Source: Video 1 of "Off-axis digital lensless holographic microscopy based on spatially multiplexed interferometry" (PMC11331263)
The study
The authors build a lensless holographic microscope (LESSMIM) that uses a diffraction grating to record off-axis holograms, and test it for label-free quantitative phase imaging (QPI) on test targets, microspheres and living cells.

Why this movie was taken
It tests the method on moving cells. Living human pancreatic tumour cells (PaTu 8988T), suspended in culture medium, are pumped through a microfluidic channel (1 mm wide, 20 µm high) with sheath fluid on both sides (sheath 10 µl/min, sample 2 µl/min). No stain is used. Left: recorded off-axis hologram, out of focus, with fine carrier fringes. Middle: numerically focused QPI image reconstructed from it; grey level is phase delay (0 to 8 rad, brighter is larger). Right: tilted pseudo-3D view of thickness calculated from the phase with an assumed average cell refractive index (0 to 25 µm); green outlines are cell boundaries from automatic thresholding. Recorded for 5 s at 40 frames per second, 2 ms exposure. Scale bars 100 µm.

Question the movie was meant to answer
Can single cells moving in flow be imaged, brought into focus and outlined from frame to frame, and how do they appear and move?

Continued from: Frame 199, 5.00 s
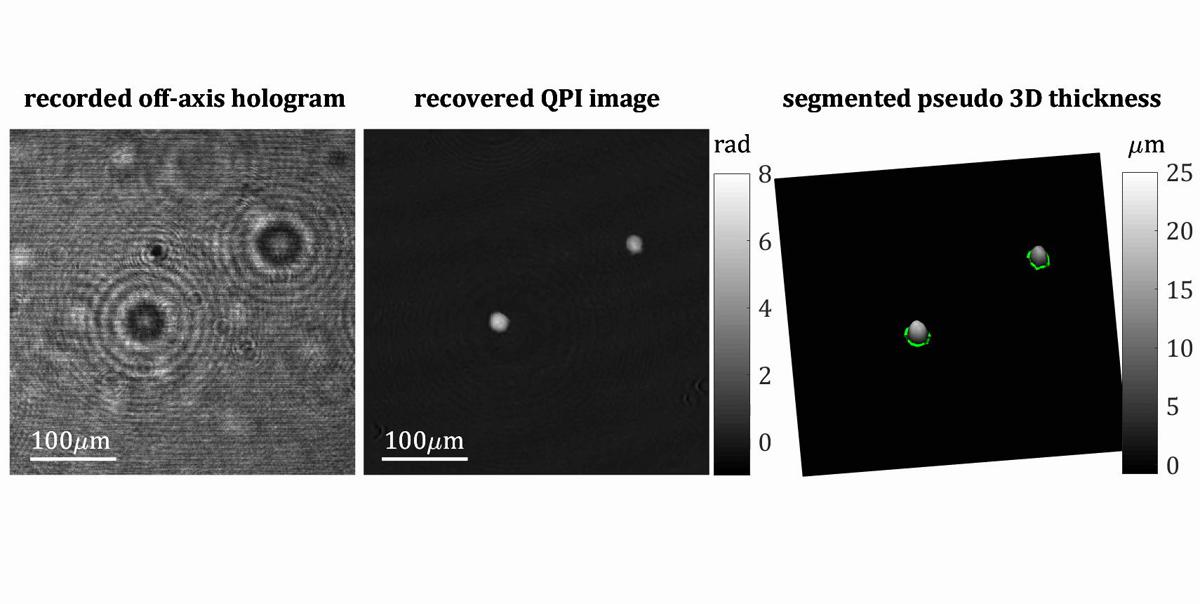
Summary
Detached PaTu 8988T cells are carried passively through a 20 µm-high channel. Their protein-rich contents delay light more than the medium does, so phase reports thickness and intracellular density together. Without a surface to grip, the cells stay compact, typically about 20 µm across, probably because cortical tension rounds them.

Single cells and pairs dominate early (0.00-1.26 s), with one trio at 0.33 s. Larger groups follow: nine cells in three groups (1.62 s), a seven-cell raft beside a 35-40 µm body (2.17 s), about 17 cells in three groups (2.45 s) and a six-cell rosette (2.93 s). Sparse views interrupt these arrivals. After 3 s singles and pairs are commonest, but trios, quartets and groups of five to seven still pass (3.64, 3.84, 4.19 s), as do two more very large bodies (3.74, 4.09 s). The recording ends with two singles.

Cluster members keep separate phase peaks, with no visible fusion or division. Changes between views are best explained by new arrivals; no cluster is seen assembling or breaking up. The sequence is not strictly consecutive: four views are exact repeats (0.96 and 1.44, 1.21 and 1.46, 3.46 and 3.71, 3.94 and 4.65 s), and no view is empty although many should be. Rates and bursts therefore cannot be trusted.

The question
The movie answers this partly. Imaging and numerical focusing succeed clearly: overlapping diffraction rings at 2.37 s resolve into two compact cells, and single cells are likewise focused at 0.00 and 5.00 s. Thresholding outlines well-separated cells, but joins touching ones into group outlines (2.17, 2.93 s) and misses small, weakly delaying bodies (0.73, 2.37, 3.54 s).

Cells appear rounded, varying in size and phase. Rapid turnover shows transport, but no cell can be followed securely between views. Cells are equally wide on both axes, so smear is at most a few micrometres; with a true 2 ms exposure that means about 1.5 mm/s or less, which would keep a cell in view for many 25 ms frames. The complete turnover instead suggests widely spaced views or a shorter effective exposure. Neighbouring views tend to share a position on one axis for about 0.2 s of movie time but not on the other. This fits a loosely focused stream that wanders sideways (around 1.82 and 4.34 s) and flows along the second axis; direction, speed and rotation remain open. The pseudo-3D reliefs depend on an assumed refractive index and are not true surfaces.

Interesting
1. Clusters vary from open chains to flat rafts (2.17, 2.35, 2.93, 3.84 s) without merging their phase peaks. Weak adhesion, incomplete dissociation or sticky DNA could explain this; the line has lost E-cadherin (PMC3688853). I am confident of the loose packing, not its cause. Compare clumping after DNase, calcium chelation or gentler and harsher dissociation, and in a taller channel.

2. Bodies of 30-40 µm recur (2.17, 3.74, 4.09 s), wider than the channel is high and with about three to four times the total phase, hence dry mass, of a typical cell. The later two are smooth and undivided, which favours giant, perhaps polyploid, cells such as those known in other tumour lines (PMC5923373) over aggregates. Their size is clear; their identity is uncertain. DNA and membrane staining would distinguish these.

3. Some cluster members delay light weakly (2.17, 2.25, 2.45 s), and small bodies travel beside cells or freely (0.68, 2.37, 3.48, 3.54 s). Smaller cells, damaged cells losing dry mass, blebs or debris are possible. My confidence in injury is low. Combine phase imaging with propidium iodide and annexin V, and compare fresh with aged suspensions.

